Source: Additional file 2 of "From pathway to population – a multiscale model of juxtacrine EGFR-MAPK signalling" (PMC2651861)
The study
The authors build a computer model in which individual epithelial cells are software agents, each carrying equations for EGFR-to-Erk signalling set off by direct contact with neighbours. They use cultures of normal human urothelial cells (from the lining of the urinary tract) to set and check the rules for cell contact and movement.

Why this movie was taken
It is one of two time-lapse recordings of real urothelial cells used to look at cell-cell contacts in low-calcium medium (0.09 mM). E-cadherin, the adhesion protein studied here, needs extracellular calcium to work. This file shows a high-density culture; its companion shows a low-density one. The frames are greyscale, look like phase contrast and show no fluorescent marker. Single panel, 60 frames, recorded at 1 frame per 10 min, so about 10 h if no frames were dropped. No clock or scale bar is visible in the frames supplied.

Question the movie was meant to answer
In a crowded culture with little calcium, how do cells move and shape themselves relative to their neighbours, and how long do individual cell-cell contacts last?

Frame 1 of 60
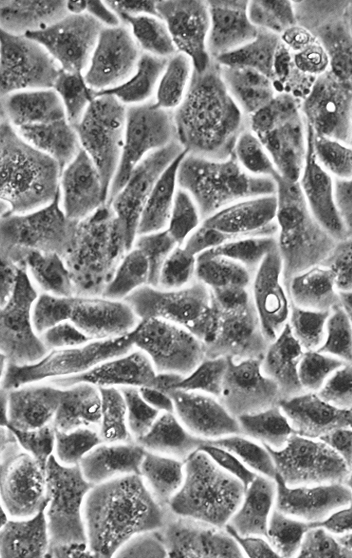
These are normal human urothelial cells, which line the urinary tract in life and here form a crowded sheet on a culture dish. Each cell crawls by pushing out actin-driven protrusions and gripping the substrate through integrins. It holds its neighbours mainly through E-cadherin, whose extracellular domains need calcium to stiffen and bind across the gap. At 0.09 mM calcium, stable adherens junctions should be largely prevented, though membranes can still touch. Such touching could let membrane-bound ligands on one cell activate EGFR and Erk in the next, so the lifetime of each contact matters to the model. The movie asks whether crowding alone keeps neighbours together.

At the start the cells occupy nearly all the substrate, so almost every cell abuts several others. They have not settled into a uniform cobblestone: slender, tapered cells wedge between broad, granular ones, some lying side by side in parallel. This suggests that cells are fitting into available space and probably migrating, but one frame cannot show movement. Bright phase halos outline many cells, indicating steps in thickness at their edges, consistent with weakly joined neighbours but not proof of absent junctions. Several large cells are full of granules and vesicles, and one vacuolated, rounded cluster is probably dying cells.

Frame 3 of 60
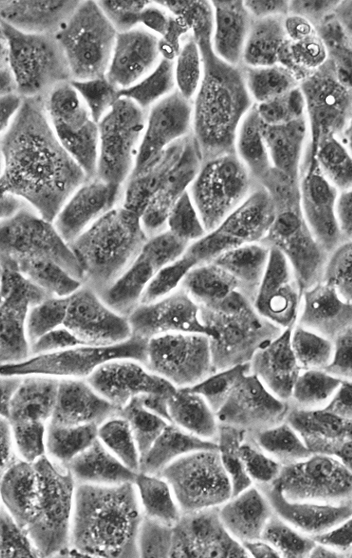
The urothelial cells are actively crawling despite the crowding: over about 20 minutes they change shape and slide past one another while the sheet stays nearly closed. Two slender cells that lay side by side along a broad granular cell become shorter and turn into a more upright wedge beside it, one with a thin sheet of cytoplasm reaching toward the flat cell above. They stay adjacent throughout, so reshaping does not have to end a contact. Nearby, a lens-shaped cell stretches into a long taper between its neighbours, and the cell with the large vacuole goes from spindle to triangular.

Actin-driven protrusion and rear contraction probably power this, with little E-cadherin adhesion to resist sliding. Crowding alone may therefore maintain touching, though 20 minutes is too short to give contact lifetimes.

A rounded cell at the lower left erupts in large dark surface swellings at frame 2 and is smooth again by frame 3. These are probably blebs, where contracting cortex lets membrane balloon out, and their loss within 10 minutes suggests a reversible process. Rounded, vacuolated bodies appear over the sheet and vanish within one frame, so they are probably loose dead cells; the earlier cluster persists but loses its dark droplets.

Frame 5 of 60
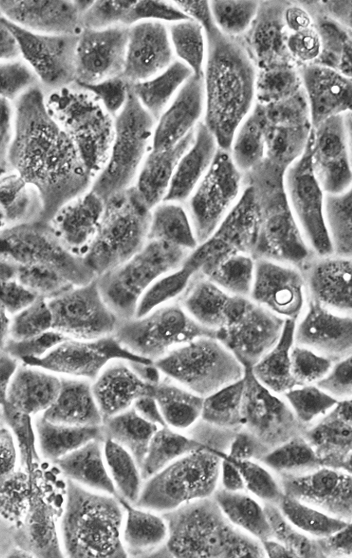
The urothelial sheet is now clearly swapping contact area between cells. Below centre, a broad cell withdraws its pointed corner within 10 minutes, and its long border with the cell beneath shrinks to a narrow bridge. By frame 5 the neighbour to its left has pushed a thin, organelle-poor lamella toward that bridge. This looks like the start of a neighbour exchange, though the contact is not visibly broken. The cell under the large vacuole extends a slim neck as the vacuolated cell rounds up, while the long spindle cell draws in its tail and advances its opposite end. Protrusion into space freed by retraction probably drives this, with weak E-cadherin adhesion offering little resistance.

Three attached cells develop dark, rounded surface swellings, one by frame 4 and the others by frame 5. These are probably blebs, from early death or reversible cortical stress, so the earlier cluster's lost droplets may also have been retracting blebs.

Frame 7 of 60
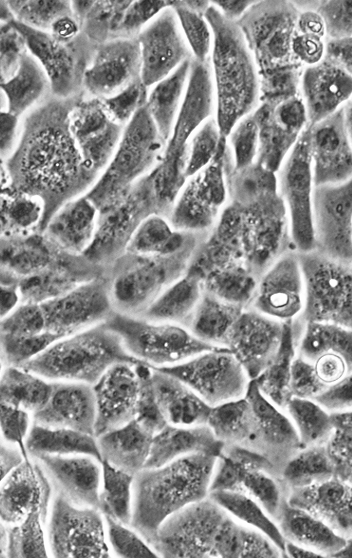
The urothelial cells keep reshaping and the sheet stays nearly closed, but the neighbour exchange below centre has stalled. The broad cell and the cell beneath it stay joined by a narrow bridge through all three frames, and the lamella beside it has not cut them apart. This contact has shrunk yet lasted at least 20 minutes, perhaps because the pulling forces balance or a small adhesive patch remains. The long spindle cell keeps shortening and broadens. The cell with the large vacuole loses its rounded outline and becomes triangular again, while the cell under it keeps its neck.

The blebs on the attached cells prove short-lived: two cells have lost nearly all of theirs by frame 6, and the wedge lying against the large granular cell has lost most by frame 7, staying attached with a ragged edge. The large granular cell itself stays flat and unblebbed. Reversible actomyosin-driven blebbing, perhaps during respreading, now fits these cells better than the early death I suggested, although debris washing away is not excluded. A cell at the left edge spreads from a bright, rounded form, with dark droplets around its margin.

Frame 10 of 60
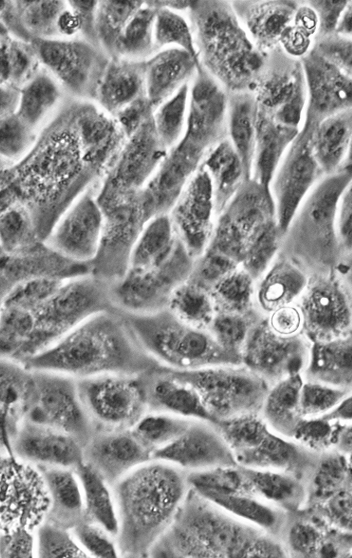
The stalled exchange below centre now completes. The narrow bridge still links the upper and lower cells at frame 8, but by frame 9 the lower cell has withdrawn its pointed tip, and the cells on either side close in and face each other across the gap. The shrunken contact was already narrow at frame 4, so it lasted at least 40 minutes, then broke within one 10-minute interval. Probably a last adhesive patch gave way under actomyosin tension, with too little E-cadherin binding to hold it. For juxtacrine signalling, this would swap one pair of partners for another without leaving either cell isolated.

Elsewhere, the tall granular cell near the top draws in its long lower taper, while neighbours fill the space. A refractile spherical body, first seen at frame 7, travels over the sheet against the cells' slow drift and lies against the vacuolated cell by frame 10. It is probably a detached, rounded cell.

Blebbing recurs in other cells. One central cell is covered in dark droplets at frame 8 and smooth again by frame 10, and the vacuolated cell also blebs and recovers, strengthening the reversible reading. The large cell near the lower left is still droplet-covered at frame 10, so its fate is open.

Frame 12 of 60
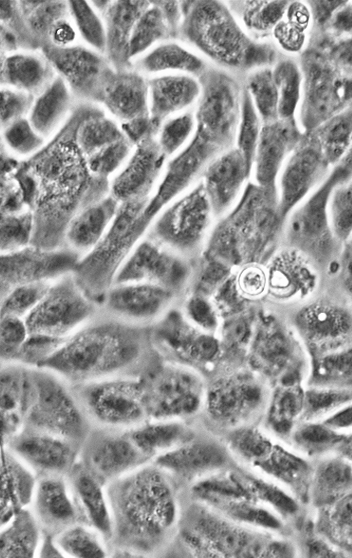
The urothelial cells keep rearranging mainly by retracting corners and filling in behind them, and the sheet stays nearly closed. Near the top, an upright tapered cell becomes triangular, then a low arch lying across the cell beneath it, all within 20 minutes. The wedge beside the large granular cell pulls in its broad lower corners and becomes oval, while neighbouring cytoplasm occupies the vacated space. Actomyosin contraction paired with neighbours' spreading probably drives both, so crowding replaces lost contacts quickly without preserving particular ones. A long oblique border sharpens between parallel cells, perhaps a seam along which they can slide.

Two compact cells become distinct beside the granular cell, but no mitotic figure is seen, so division is not established.

The spherical body comes to rest beside the vacuolated cell by frame 11. That cell is smooth at frame 11 and droplet-covered again at frame 12, so its blebbing is repetitive. The lower-left cell's droplets are gone by frame 11; only its margin remains in view at the field edge, with flat cells alongside, so recovery is possible but not fully seen.

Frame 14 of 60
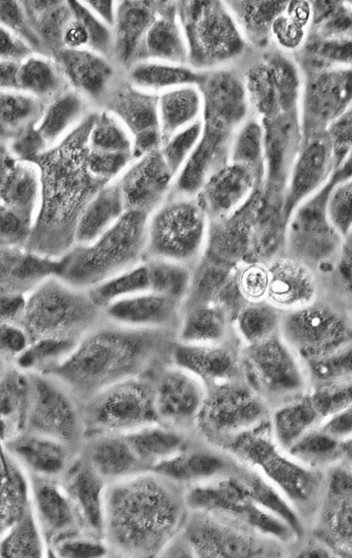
The urothelial cells make a second apparent neighbour exchange, this time by shortening along the oblique seam. The tapered granular cell on one side of the seam pulls in its upper point within 10 minutes and is nearly round by frame 14. Across from it, two elongated cells meet end to end through a thin, dark neck at frame 13, and by frame 14 the upper one has withdrawn its tip. The round cell now approaches the granular cell opposite through that gap. Cortical actomyosin contraction probably drives this, with weak adhesion letting the ends part. So the seam I proposed as a sliding track was short-lived.

Not every contact turns over this fast. The two compact cells beside the large granular cell stay paired while their shared border swings from oblique to nearly horizontal, so contacts can rotate without breaking.

The large granular cell's left neighbour replaces a ragged margin with a smooth one by frame 13. The vacuolated cell still has a granular fringe at frame 13; at frame 14 softer focus blurs it, so a recovery cannot be claimed.

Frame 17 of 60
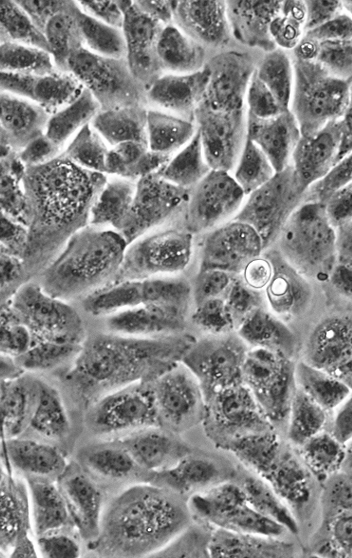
The urothelial cells keep exchanging partners, but contact lifetimes differ sharply. The two compact cells I called a rotating pair do not keep that arrangement. One rounds up at frame 15, and by frame 17 a row of small cells lies there, while the large granular cell becomes rounder and loses its upward extension. I cannot follow every identity through this shuffle, so a division cannot be assumed. Below centre-left, a long cell pulls in its pointed upper end between frames 16 and 17, leaving a blunt, dark rim, probably from actomyosin contraction after weak attachments yield. By contrast, three slender horizontal cells, two end to end above a third, stay together for all 30 minutes, so low calcium does not make every contact brief.

Small dark droplets and nucleoli become visible in almost every cell at once as focus sharpens at frame 15, so those droplets are probably intracellular vesicles or lipid droplets and not a wave of blebbing. The vacuolated cell's fringe is different: at frame 16 it still lies around the cell margin, and by frame 17 the cell is smooth and narrow, so a bout of blebbing probably ended here.

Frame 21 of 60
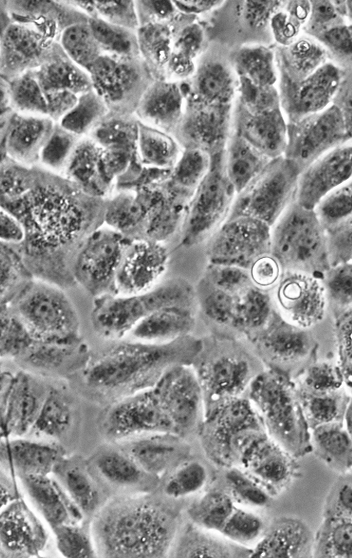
The urothelial cells now contract faster than neighbours fill in behind them, so gaps open and crowding no longer guarantees replacement contacts. At the lower right, long spindle cells pull in their tapered ends by frame 19 and are compact by frame 21, beside a widening smooth area that is probably bare substrate, though a very thin lamella could look similar. A neighbouring cell has a spiky edge there, suggesting retraction fibres. In the centre, an elongated granular cell rounds up by frame 21 beside another gap, and a third opens left of centre in the lower half. Together the smooth areas grow from about 1% to at least 2.5% of the field. Actomyosin tension with weak E-cadherin adhesion probably lets these borders part.

Other contacts survive deformation. The three horizontal cells remain together, about 70 minutes since frame 14. Above the large granular cell, two small cells round and bulge against each other without separating.

The vacuolated cell rounds and again carries dark droplets around its margin at frames 20 and 21. Their position outside the cell body supports blebbing, now as a repeated event in this cell.

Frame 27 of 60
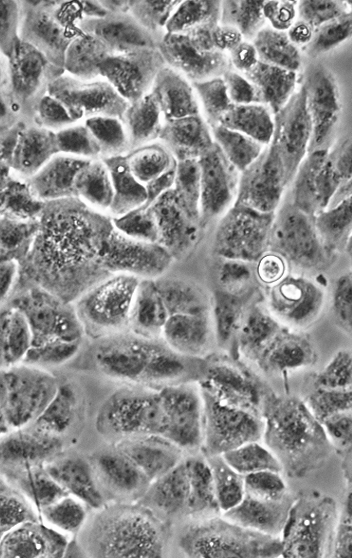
The urothelial cells respread in places, but the sheet as a whole does not close: bare area stays near 2-3% of the field from frame 21 to frame 27, so contraction and filling now roughly balance. In the centre, the rounded granular cell stretches into a spindle by frames 23-24 and is a plump oval by frame 27, now against the cluster to its right. Rounding was therefore reversible shape cycling, probably alternating cortical contraction and protrusion, although the pale gap near it remains. At the lower right, the bare area persists until about frame 25, then a granular cell spreads broadly and covers nearly half of it by frame 27. Left of centre, meanwhile, a second bare area has grown to a similar size by about frame 26.

Near the top left, compact cells sharpen their borders yet largely stay together for 60 minutes. One polygonal cell becomes oval, while the flatter neighbour with a bright vesicle curves along its side. This could be partial overlap or wrapping; engulfment is not shown.

The three horizontal cells shorten into a compact cluster without visibly separating, about 130 minutes since frame 14 if identities hold. The vacuolated cell loses its marginal droplets by frame 26, consistent with bleb retraction.

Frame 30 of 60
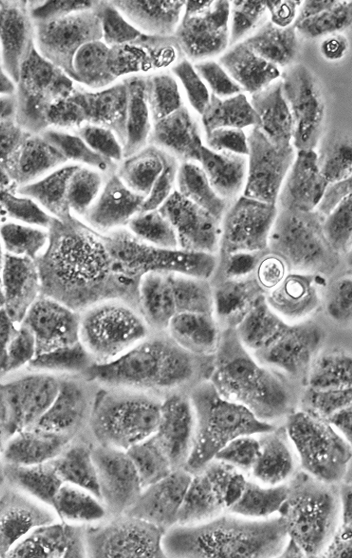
The urothelial cells keep some contacts while losing others, and local crowding seems to organise which. Near the top, compact cells narrow into columns and line up against a bright, continuous seam that is sharp by frame 30, separating them from the cells above. Shared lateral pressure and cortical tension probably straighten it, though the halo could mark a height step or a gap. The polygonal cell below it stays bordered by the same curved neighbours despite changing shape, favouring lasting overlap over engulfment.

The central granular cell loses much of its broad contact with the cluster to its right as it rounds by frames 29-30. That cluster still holds together, about 160 minutes since frame 14 if identities are correct.

At the lower right, the broadly spread granular cell has already contracted by frame 28, so its filling of the bare area was brief; neighbours largely close the space by frame 30, and the bare area left of centre closes over the same interval. By contrast, a new bare area opens at the upper right edge from about frame 28. The vacuolated cell roughens with marginal droplets at frames 28-29, then smooths, supporting repeated blebbing.

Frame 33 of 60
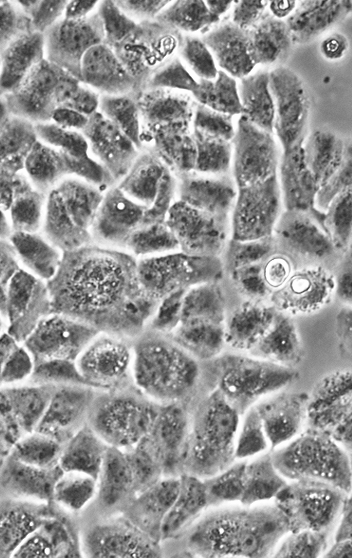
The urothelial cells dismantle the bright seam near the top within about 20 minutes, so that alignment was temporary rather than a fixed tissue boundary. The seam is still largely continuous at frame 31. By frame 32 two stacked cells beneath it bulge into its line and become ragged and peppered with dark droplets; by frame 33 the upper one is compact, with a pale, ragged rim. Most adjacent cells stay smooth, so a focus change is unlikely, and local blebbing or retraction under cortical tension fits better.

Lower in this group, the rounded cell and its left neighbour lose their bright dividing halo by frame 32 and share one domed outline with a faint internal border. They have probably closed up or overlapped; fusion is not shown. The polygonal cell keeps its slender flanking neighbour, while the long straight borders of the stacked flat cells to the right also persist.

Below the vacuolated cell, which is droplet-fringed again at frame 33, retraction reopens a bare area, so the earlier closure did not last.

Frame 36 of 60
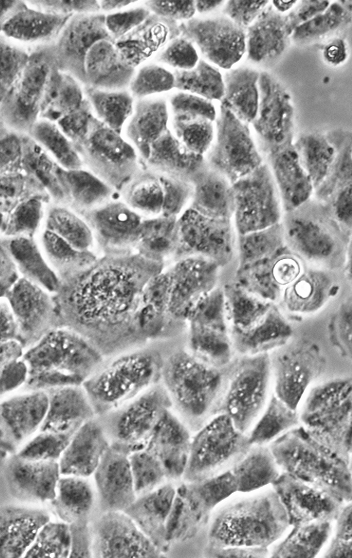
The urothelial cells rebuild borders where the seam broke down, so that roughening did not lead to death or lasting separation. Near the top, the two ragged stacked cells spread into a poorly divided, droplet-peppered group at frame 34, smooth out by frame 35, and by frame 36 lie left of and below two neighbours that have rounded into a nested pair. A bright new border between them suggests steeper edges, probably from cortical contraction after brief blebbing and respreading. The cells stay adjacent while their arrangement turns from stacked to clustered. Below them, the formerly polygonal cell rounds but keeps its curved neighbour, now shorter, about 90 minutes after frame 27.

Beside the bare area, the tapered cell that pointed into it swings from horizontal to upright in 30 minutes, and the cell to its right spreads a thin, ragged-edged lamella into part of the space. The vacuolated cell again loses its droplet fringe by frames 35-36; one dark body left beside it could be a shed bleb or debris.

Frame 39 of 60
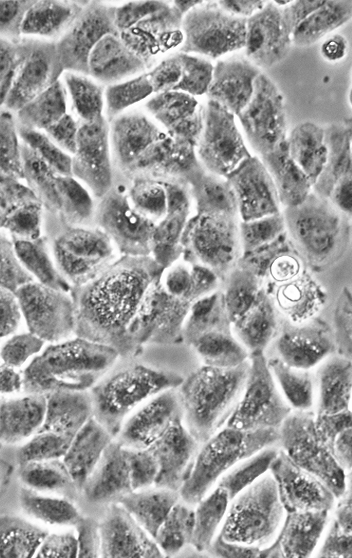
The urothelial cells again replace one set of borders with another while many neighbours stay together. Near the top, the nested pair flattens into the cluster: its enclosing bright rim breaks up by frame 38, and by frame 39 only an oblique stretch remains. Meanwhile two cells to the left turn into an upright column along a new, straight seam. The pair's steep edges thus lasted only a few frames, whereas contact persists, probably because respreading lowers cortical tension. The rounded cell below keeps its curved neighbour, which lengthens around it again, about 120 minutes after frame 27.

The bare area at the upper right reaches its greatest extent so far by frame 38, at least 2% of the field or room for roughly two cells. Here crowding plainly fails to keep neighbours touching. Below the large granular cell, another gap opens by frame 38 and widens as that cell's thin lower skirt withdraws. Beside it, a small cell becomes round and strongly haloed by frame 39; this could be contraction or mitotic rounding, but no chromosomes are resolved.

The vacuolated cell spreads to the right at frame 37, then contracts with a new droplet fringe by frame 38, linking its probable blebbing to retraction.

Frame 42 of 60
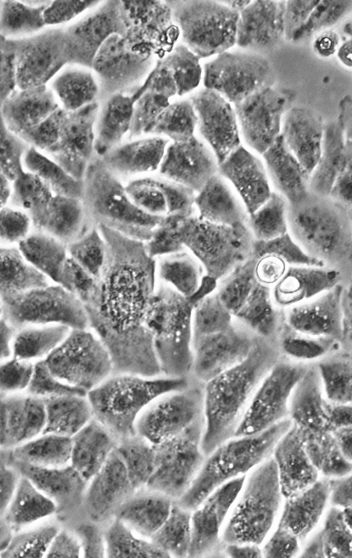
The urothelial cells close the gap below the large granular cell by respreading: that cell pushes a broad, organelle-poor lamella downward, leaving only a small pocket by frame 42. Its earlier withdrawal was therefore reversible, and actin-driven protrusion into free substrate probably restores contact with the cells below.

To the lower right, contacts are exchanged. The cell marked by one bright vesicle loses its slim upper neck, and with it its link to the cell above, by frame 40. The dark wedge beside it pulls in its lower taper, becomes a horizontal spindle by frame 41 and is compact by frame 42. Contraction probably outpaces weak adhesion here.

The small haloed cell flattens into an angular shape by frame 41, then regains a bright polygonal rim without visibly dividing, so mitotic rounding now looks unlikely. The vacuolated cell loses its fringe and extends a smooth taper, again pairing spreading with bleb loss. The curved-neighbour contact persists about 150 minutes after frame 27, its inner cell now lens-shaped.

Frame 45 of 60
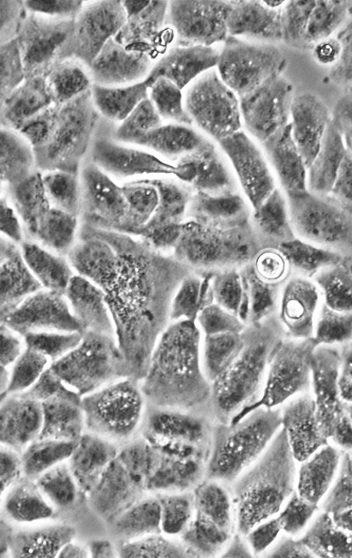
The urothelial cells now move while leaving thin tethers behind, so narrow contacts can outlast broad ones. At the lower right, the cell with one bright vesicle shifts away from its pointed lower end: body and vesicle move off while the tip stays near the two cells below, drawn into a thin, dark process by frame 45. Front traction on a rear still stuck to substrate or neighbours would probably do this, though the tip may also be advancing slightly. Near the top, two cells with a broad end-to-end border at frame 43 are joined by frame 45 only through a needle-like neck ending in a dark knob, probably overlap or tension.

The sheet as a whole is closing. The bare area at the upper right shrinks from about 2% to under 1% of the field between frames 42 and 45 as bordering cells spread into it. Beneath the large granular cell, a compact granular neighbour spreads downward into a broad trapezoid after the cell below withdraws its long taper by frame 43. The haloed cell flattens into a narrow wedge, further weakening mitotic rounding. The curved-neighbour contact persists about 180 minutes after frame 27, but its enclosing rim opens on one side. The vacuolated cell turns upright without a droplet fringe.

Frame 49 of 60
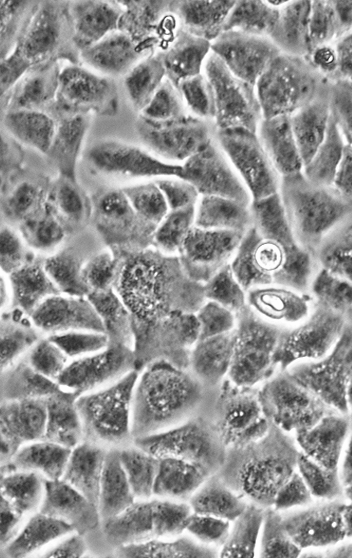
The urothelial cells resolve the two narrow links differently, so narrowness alone does not predict a contact's lifetime. At the lower right, the dark process has gone by frame 46; its cell ends in a blunt point, then becomes a compact, tilted oval. Rear adhesion probably failed under actomyosin tension, making that tether brief. Near the top, the needle-like neck survives and thickens by frame 49, keeping its two cells joined about 60 minutes after frame 43, while bare space opens beside the left cell.

Below that pair, the nested arrangement flattens but its members stay together. The inner cell, recognisable by its ring-shaped vesicles, loses its curved rim by frame 46 and is broad and angular until frame 49, still pressed between the neighbour with bright vesicles and the cell on its other side. The enclosing shape therefore ended, whereas the contacts continue, about 220 minutes after frame 27.

The trapezoid granular cell withdraws its upper taper and rounds, leaving a gap beside it, while the large upper-right bare area is nearly closed. A spindle cell to its lower right also compacts, acquiring a ragged, beaded margin, probably from retraction. The vacuolated cell turns from upright to a horizontal lens, its vacuole elongating with it.

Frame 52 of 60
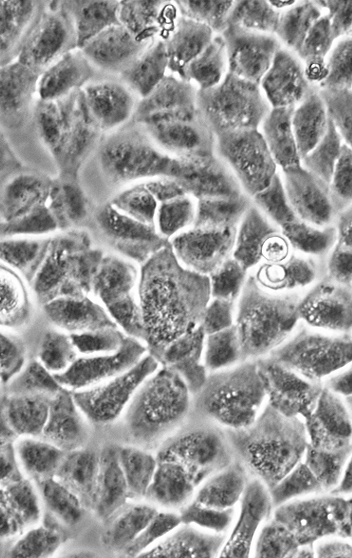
The urothelial cells show again that a thin contact can recover, because respreading can rebuild it. Near the top, the cell joined to its neighbour by the needle-like neck broadens from frame 50, and by frame 52 the two meet along a wide, indistinct border. The contact has lasted about 90 minutes since frame 43. Protrusion and overlap probably re-enlarge it, making it wide enough for more ligand-EGFR encounters.

To the lower right of the large granular cell, the ragged cell with a pair of bright vesicles spreads steadily to cover the nearby gap, so its beaded retraction was reversible. By frame 52 it lies along a long seam beneath its neighbours. The large granular cell instead draws in its broad lamella and becomes a sharp-edged upright polygon, probably through cortical contraction, while neighbours stay pressed around it.

The vacuolated cell shortens by frame 50 as its vacuole rounds up, then sits against the persistent spherical body without a droplet fringe. The vacuole's changing shape probably reflects squeezing by its cell; engulfment is not shown.

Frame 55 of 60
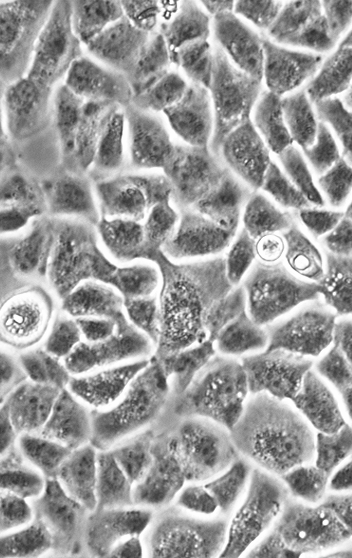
The urothelial cells break up a column of neighbours while spreading cells take over the space. To the right of the large granular cell, three small stacked cells lose their straight shared border from frame 53. By frame 55 the top one is an upright lens, apparently cut off from the rest, the middle one is flat and poorly outlined, and the lowest is a horizontal oval. The large granular cell's pale lamella now reaches in beside them, so local contraction coupled with protrusion probably drives the exchange; the middle cell may be overlapped rather than lost.

At the lower right, another granular cell spreads from a ragged fan into a smooth, broad disc, probably by protruding around most of its edge while its neighbours stay pressed against it. The gap above the three-cell cluster left of centre closes by frame 54 as nearby cells move in.

The vacuolated cell flattens into an oblique spindle, its vacuole now within the lower end and clear of the spherical body. This supports a vacuole carried inside the cell as it reorients.

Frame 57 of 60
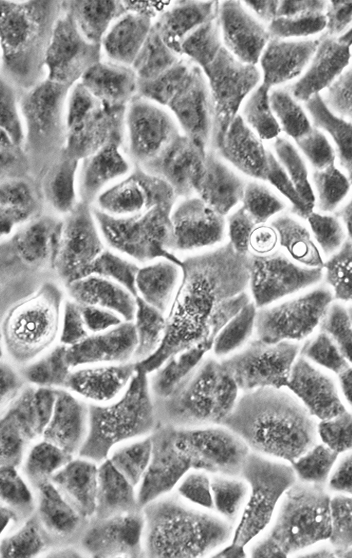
The urothelial cells mostly turn and reshape without losing their neighbours, so a contact can change direction faster than it breaks. The large granular cell tilts from upright to oblique over 20 minutes: its organelles trail toward a dark, tapered lower end while its broad pale lamella stays spread at the top. To its lower right, the small oval cell swings from horizontal to a steep spindle, still pressed between its neighbours. Lamella at one end and a taper at the other suggest front-rear polarity, with actin protrusion ahead and actomyosin contraction behind. A granular spindle cell near the bottom shows the same pattern, and beside it two compact cells sharpen their shared border.

At the left edge, the rounded, haloed cell becomes teardrop-shaped with pale cytoplasm around its body, probably respreading, though a flat cell beneath could look similar. The vacuolated cell keeps its vacuole at the lower end and draws out a pointed tip.

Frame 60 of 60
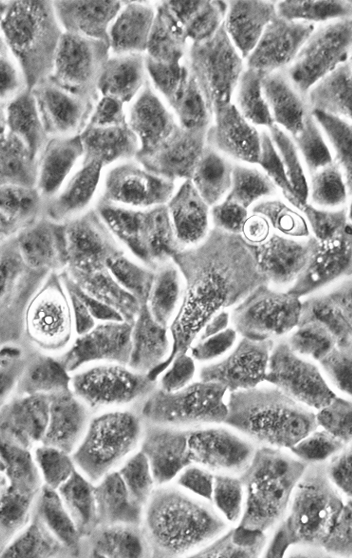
The urothelial cells end the recording still exchanging contacts. Below the spherical body, a broad cell draws in its lower corners and rounds, so its long oblique border with the granular cell beneath shrinks. The cell with bright vesicles pushes a pale lamella into that space from the right by frames 59-60, probably protrusion following contraction. The large granular cell keeps its lamella and tapered end, but the thin dark process at its upper corner disappears between frames 59 and 60, probably a retracted tether. Beside it, the poorly outlined cell regains a bright rim, supporting overlap rather than loss. The bottom spindle cell withdraws its taper, while its two compact neighbours stay paired.

The left-edge cell remains rounded and haloed as a sharper teardrop, so the respreading I suggested did not progress. Near the top, the inner cell of the nested group is again enclosed by a curved rim and still touches its neighbour with bright vesicles, a contact that can be followed for about 450 minutes, since frame 15.

Over about 10 hours, crowding kept most cells touching without settling the sheet: some links broke within 10 minutes, while at least one lasted most of the recording. Without a normal-calcium comparison, weak E-cadherin adhesion remains an inference.

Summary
Urothelial cells crawl by protruding at some edges and contracting at others, so crowded neighbours probably push, pull and refill one another's space. Through about 9 h 50 min the sheet never settles. A stalled neighbour exchange completes at about 80 min (frame 9), and a second follows by 130 min (frame 14). From about 180-200 min contraction outpaces filling. Bare gaps then occupy roughly 1-3% of the field until about 410 min, the largest at the upper right being widest near 370 min; respreading brings the total below 1% by 440 min. A bright seam near the top, sharp at 290 min, breaks up by 320 min while cells there stay adjacent. From 440 min thin tethers appear: one is lost by 450 min, another widens by 510 min. Exchange continues to the end. Actomyosin tension against weak E-cadherin adhesion probably explains this turnover, but neither was measured. In other work on these cells at 0.09 mM calcium, E-cadherin was diffuse in the cytoplasm and moved to borders only after calcium was raised (PMC2964323).

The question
The movie answers partly. It clearly shows crowded cells alternating between spindle, wedge, oval and polygonal shapes, sliding, and replacing neighbours (frames 1, 12, 30, 45 and 60 sample this). Contact lifetimes vary widely: one shrunken bridge lasted at least 40 min and then broke within one interval (frames 4-9), a three-cell horizontal cluster apparently held for about 160 min (frames 14-30), and two neighbours recognisable by their vesicles stayed in contact for about 450 min (frames 15-60). These are examples, not a distribution. Ten-minute sampling, uncertain identities elsewhere and contacts already present at the start limit the estimates. Phase contrast cannot separate adhesion from touching or overlap, and calcium's effect needs a matched normal-calcium culture.

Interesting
1. The large granular cell travels from well to the left of the spherical body to close below and left of it between frames 12 and 60, about four cell diameters relative to that body, staying broadly spread for most of the way. It could be an older or differentiated cell that still migrates through a crowd. Fairly sure of the travel, unsure of the cell state. Test with nuclear tracking, DNA content, and senescence and differentiation markers.

2. One cell nests within curved neighbours (about frames 26-45), flattens (46-49), then is enclosed again by the end, without losing its vesicle-marked neighbour. Repeated overlap, which would enlarge the area for juxtacrine signalling, fits better than a one-way cell-in-cell event. Confident of the lasting contact, unsure of its geometry. Test with confocal sections of membrane-labelled cells and an Erk reporter.

3. The vacuolated cell stays attached for nearly 10 h, its vacuole changing shape as it turns. Probable blebbing comes in about six bouts (near frames 8, 12-16, 20-25, 28, 34 and 38) and is not seen after frame 41, about when bare space beside it closes. Blebbing may depend on retraction at a free edge. Sure of survival and of the bouts, unsure of the cause. Test with membrane and actin reporters, a viability dye and myosin inhibition.

